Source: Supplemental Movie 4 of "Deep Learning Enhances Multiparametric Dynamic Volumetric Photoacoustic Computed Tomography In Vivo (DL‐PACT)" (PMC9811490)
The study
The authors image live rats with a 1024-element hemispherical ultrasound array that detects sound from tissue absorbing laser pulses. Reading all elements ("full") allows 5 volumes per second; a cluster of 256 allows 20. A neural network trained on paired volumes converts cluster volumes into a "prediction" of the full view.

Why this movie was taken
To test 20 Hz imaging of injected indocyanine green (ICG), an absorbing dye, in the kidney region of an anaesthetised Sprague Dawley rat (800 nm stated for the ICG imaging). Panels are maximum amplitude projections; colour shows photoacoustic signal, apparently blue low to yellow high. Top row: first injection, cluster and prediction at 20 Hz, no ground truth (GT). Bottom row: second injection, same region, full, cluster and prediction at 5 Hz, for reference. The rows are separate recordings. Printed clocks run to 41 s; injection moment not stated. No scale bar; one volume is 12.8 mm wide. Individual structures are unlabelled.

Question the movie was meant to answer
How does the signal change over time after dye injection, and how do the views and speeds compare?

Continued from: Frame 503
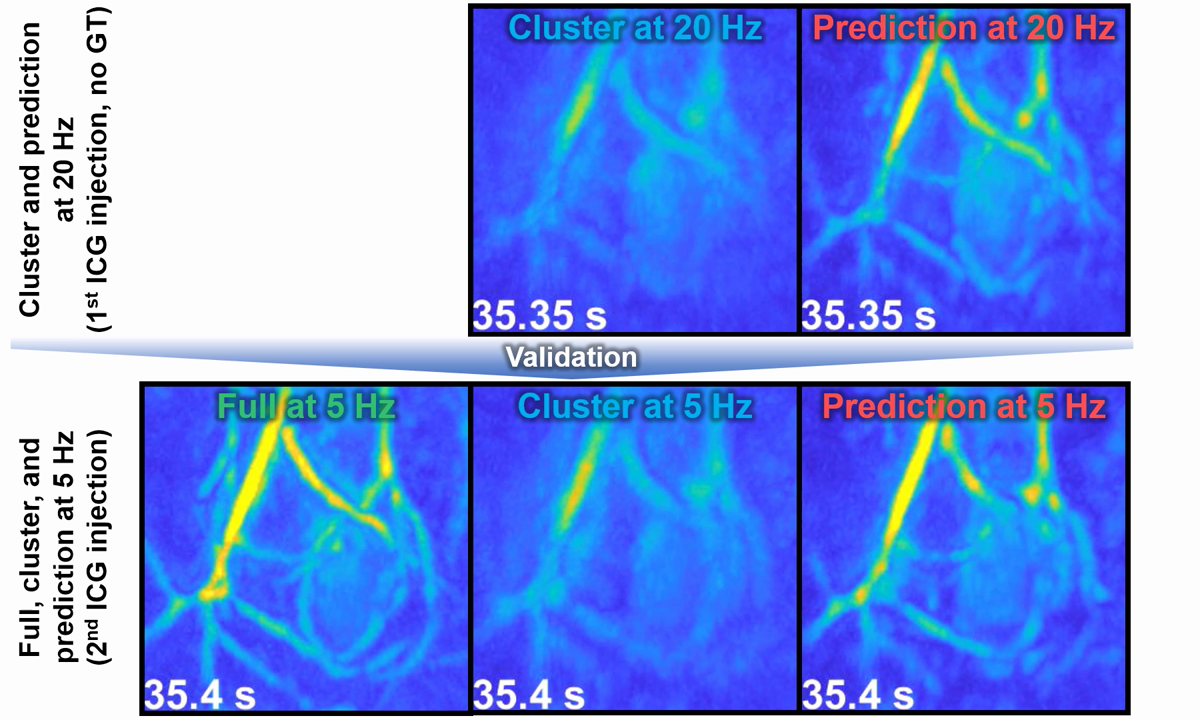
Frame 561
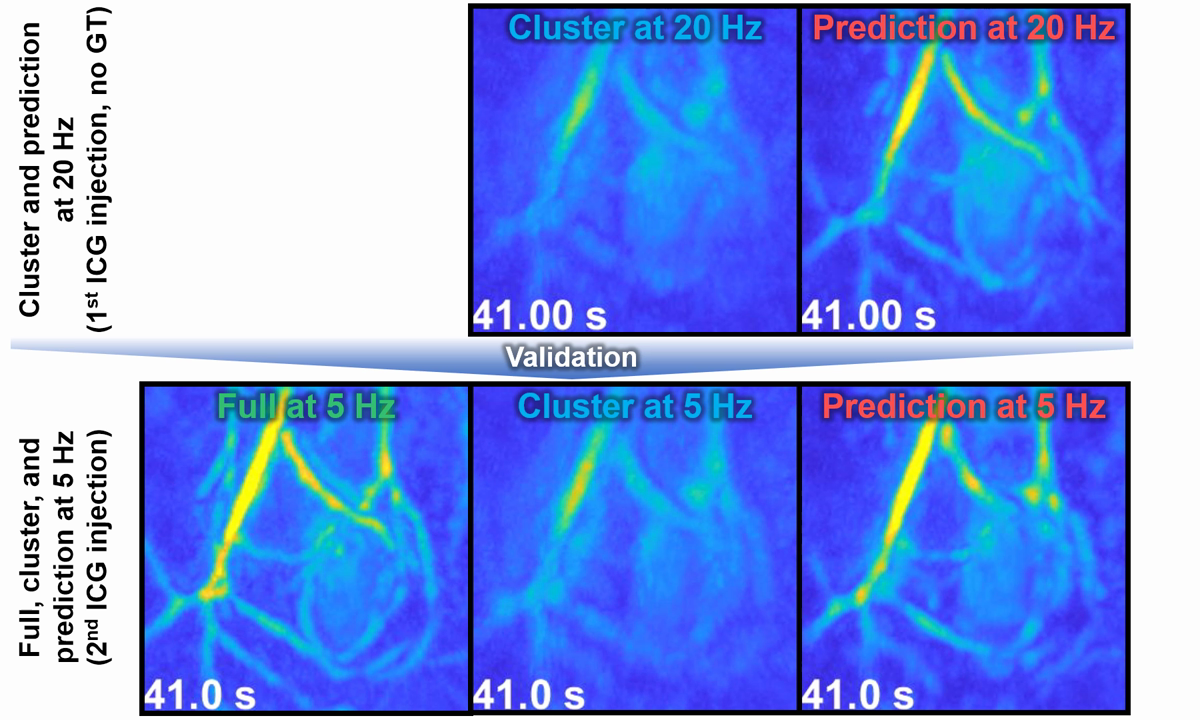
The circulation ends with dye still raising the vessels above baseline in both recordings, about 35 s past the symbols, but on a slow downward slope. After the second injection, the full view keeps the main vessel and branching point near the display ceiling, while the oblique vessel weakens slightly, consistent with protein-bound ICG recirculating and slowly clearing. At the published rat rate of about 38% per minute [PMC8682902], the liver would remove only a few percent of the dye over these last 6 s, and saturation could hide that in the main vessel.

The prediction briefly restores the oblique vessel's far part near 36.2-36.4 s, then loses it, although the full view shows it throughout. A brief movement probably put the tissue into a geometry the network handles better, so this dropout is not a loss of blood or dye.

After the first injection, the decline flattens: the main vessel in the cluster view has given up about 40% of the rise it reached near 22 s, and the oblique vessel's far part about half, with little further loss since 38 s. A drop that slows to a lower level fits a bolus mixing toward a common blood concentration. The oval bed keeps its modest gain while the vessels fall, but the arterial or venous identity of the vessels remains unresolved.

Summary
The heart and lungs mix injected ICG into blood before vessels carry it through the kidney region; plasma protein binding keeps most dye intravascular. Haemoglobin already outlined the vessels at the start. A syringe symbol, shown from about 6 to 9 s, apparently marked injection in both recordings. In the first, the main vessel brightened from about 4.7 s, slightly before the symbol, most others followed by 6-7 s, and the descending vessel only from about 9-10 s; vessels peaked between 17 and 23 s. In the second, the full view stayed near baseline until about 12 s, then climbed with a brief pause near 16 s to a peak near 25-31 s. Signal then fell slowly: by 41 s the first-injection vessels had lost a third to a half of their gain in the cluster view, the second-injection vessels less. Mixing of dye into the blood volume probably explains most of this, with liver uptake adding to it, since plasma ICG falls about 38% per minute in healthy Sprague Dawley rats [PMC8682902]. Two lasting body shifts, about 0.3 mm at 19 s in the first recording and 0.7 mm at 27 s in the second, caused sudden opposite changes between vessels. The oval bed gained modestly and then held. No vessel's arterial or venous identity was established.

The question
Largely answered for timing, only partly for speed. Vessel signal rises over 10-15 s, peaks and declines slowly: compare 0.00, 9.30, 22.65 and 41.00 s for the first injection, and 9.4, 16.8, 28.4 and 41.0 s for the second. Saturation hides the decline in the predicted and full main vessel, but the cluster view shows it. The cluster view loses fine branches; the prediction recovers many seen in the full view, but drops the oblique vessel's far part (41.0 s) and catches brief flares weakly. At 20 Hz, finer timing is sampled: the authors' arrow covers about 9 mm in 0.75 s (1.2 cm/s). No dye front moves with it, and these slow rises would also be visible at 5 Hz. Separate injections, body shifts, display saturation and missing 20 Hz ground truth prevent a direct speed comparison or dye quantification.

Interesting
1. The second rise starts about 6 s later relative to the symbol and is somewhat slower (about 14 s against 10 s for most of the field-average gain). Slower delivery, changed cardiac output or inexact symbol timing could cause this; the first rise even precedes its symbol. Confidence is high in the difference, low in the cause. Test with pump-timed repeat injections, ECG and blood-pressure recording.

2. The descending vessel lags most others by about 3-4 s after both injections, starting near 9-10 s and 17 s, before either body shift and also in the cluster views. Later, possibly venous, filling is one reading; a deeper position or overlap in projection is another. Confidence is fairly high in the lag, low in venous filling. Test with multiwavelength oxygenation imaging and Doppler ultrasound.

3. The oval bed gains less than nearby vessels, much of it shared with surrounding tissue, then holds while the vessels decline. In the same study's separate kidney recording, the labelled kidney also gains modestly and holds while its vessels fade and the liver keeps brightening, so weak bed gain need not mean poor perfusion. At about 3 by 5 mm, the oval is at most part of a kidney. Confidence is moderate in the pattern, low in its cause. Test with depth-resolved curves, anatomical ultrasound and contrast-enhanced ultrasound perfusion.

